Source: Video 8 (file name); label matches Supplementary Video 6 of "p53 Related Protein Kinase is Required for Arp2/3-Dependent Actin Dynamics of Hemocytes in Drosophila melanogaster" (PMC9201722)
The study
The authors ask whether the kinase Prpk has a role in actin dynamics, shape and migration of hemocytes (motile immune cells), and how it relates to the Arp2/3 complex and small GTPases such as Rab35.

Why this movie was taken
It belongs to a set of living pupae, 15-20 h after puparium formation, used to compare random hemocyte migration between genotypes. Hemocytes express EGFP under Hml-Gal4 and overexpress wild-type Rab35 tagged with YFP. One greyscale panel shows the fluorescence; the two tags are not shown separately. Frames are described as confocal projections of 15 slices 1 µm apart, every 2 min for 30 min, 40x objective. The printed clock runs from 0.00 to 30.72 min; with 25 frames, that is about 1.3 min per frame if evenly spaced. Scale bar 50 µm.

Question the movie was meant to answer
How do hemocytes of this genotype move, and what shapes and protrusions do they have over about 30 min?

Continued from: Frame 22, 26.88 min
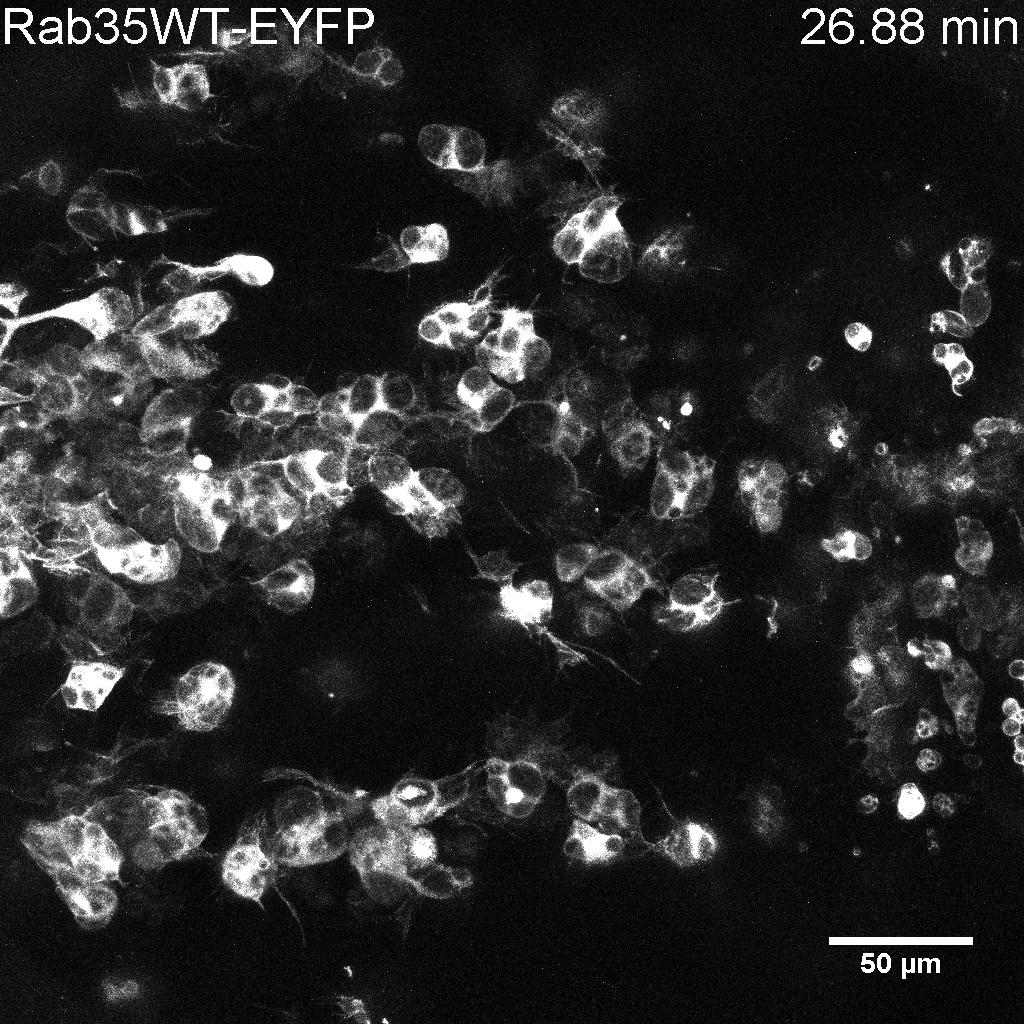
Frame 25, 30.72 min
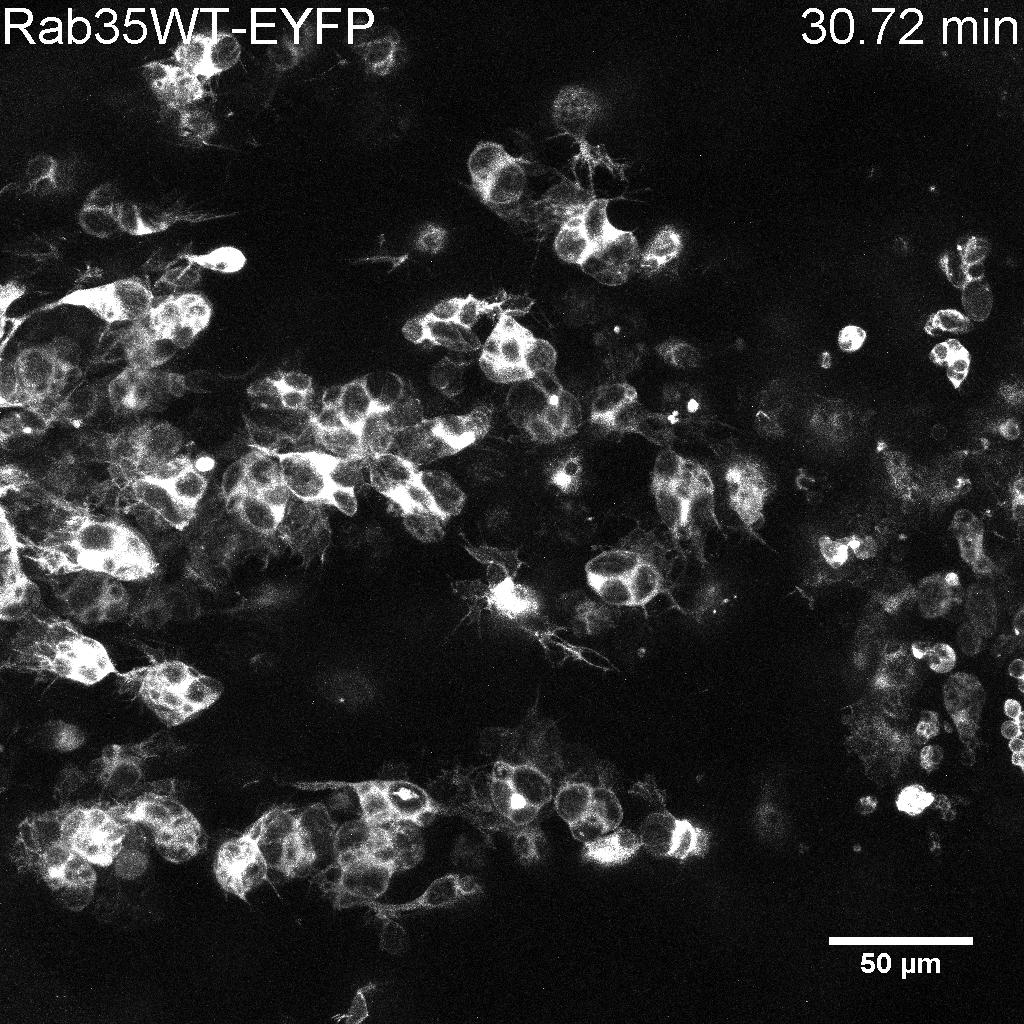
The hemocytes are still stepping into their protrusions at the end of the movie. The upper two-compartment hemocyte travels about 18 µm into its faint spread skirt, mostly after 28.16 min (near 6 µm/min), keeping both compartments; contraction against adhesions in that lamella probably pulls it along. Below the cluster, a loaded cell steps about 10 µm toward its spikes within 1.3 min, then stops and changes from round to pointed.

The brightest central cell's long process draws its tip back about 10 µm and frays into parallel strands. Its base thins but still seems to meet the dim margin of the body, which shifts about 5 µm away, so competing anchors may be weakening, yet release is not shown. The short tuft left by the star-shaped cell shrinks and is gone by 29.44 min. A faint ribbed fan spreads from the cluster's underside, so lamellipodium-like fronts still form. Two other tapered or spiky cells fade, perhaps by leaving the imaged depth.

Over 30 min, heavy cargo and abundant processes are compatible with stepwise, reversible crawling. Compared with the study's control pupa, bodies shift about 1.0 against 0.6 µm/min (medians over about 4 min), so excess Rab35 does not block migration and may raise it, but one pupa per genotype cannot prove that.

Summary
These pupal hemocytes crawl by protruding, anchoring and contracting, and probably use Arp2/3-branched actin in broad fronts and bundled actin in spikes. They do this while holding large, signal-poor compartments, probably mostly phagosomes. At 0.00 min, loaded bodies already bear spread skirts and long processes. By 3.84 min some cells crawl at 2-3 µm/min, and by 7.68 min many processes collapse, giving smoother bodies. A broad, ribbed fan advances near the cluster at 11.52 min, and the cluster re-packs by 15.36 min. By 19.20 min one cell has swung its fan to a new flank, and its body follows by 23.04 min. Other bodies pull into their anchored arms between about 20 and 27 min. Near the end, the upper two-compartment cell steps about 18 µm into its lamella, while the brightest central cell's long process frays and draws back. Rounding is often reversible, and compartments persist during movement. Contraction, adhesion and actin are inferred from shape changes, since none is labelled separately.

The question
Largely answered for this pupa. Hemocytes of this genotype, probably Rab35 excess alone because another movie of the set is printed as Rab35 plus Prpk RNAi, move individually and in steps, usually at 2-6 µm/min during a step, with pauses and turns. Averaged over 3.84 min windows, bodies shift at a median of about 1.0 µm/min, and about one window in six exceeds 2 µm/min. The group farthest from the main cluster hardly moves (about 0.4 µm/min, 0.00-30.72 min). Shapes range from smooth ovals (7.68 and 23.04 min) to spiky stars (15.36 min) and tapered or fan-bearing cells (11.52 and 30.72 min). Processes can trail and retract (3.84 min) or anchor an advance (23.04 and 26.88 min).

The same tracking gives a median of about 0.6 µm/min in the control pupa, 0.1 with Arpc4 RNAi and 1.2 with Rab35 plus Prpk RNAi. Arp2/3 loss therefore goes with near-arrest although thin processes remain, and excess Rab35 does not block migration. With one pupa each, different fields, and tracking that mixes movement with shape change, a real increase by Rab35 is not proven.

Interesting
A star-shaped hemocyte seen at 15.36 min thins into strands and leaves a 10-15 µm tuft with no visible link from about 23.04 to 28.16 min; it is gone at 29.44 min. The slender arbor near the upper three-lobed cell, isolated at 15.36 min, likewise fades after 19.20 min. Hemocytes may shed adherent fragments, or the bodies may lie outside the imaged depth. Confidence in shedding is low; deeper stacks with membrane and nuclear markers would test it. Branched structures at the field's edge probably belong to cells lying outside the field.

One lower hemocyte has a bright inclusion inside a signal-poor compartment from 19.20 min to the end, and a similar one in the same group is visible from about 5 to 12 min. It could be an engulfed fluorescent hemocyte fragment not yet acidified, or a fold of cytoplasm, though lasting over 11 min makes a passing fold less likely. The inclusion is clear, its identity uncertain. Single optical slices, an acidity dye and photoconverting neighbouring hemocytes would help.

Small, compartment-filled bodies in the far group barely move while cells elsewhere step repeatedly. They may be dying, weakly adherent, or on a different tissue surface. The contrast is fairly certain, its cause unknown. Caspase and integrin reporters, labelled surrounding tissue and longer recording could separate these.

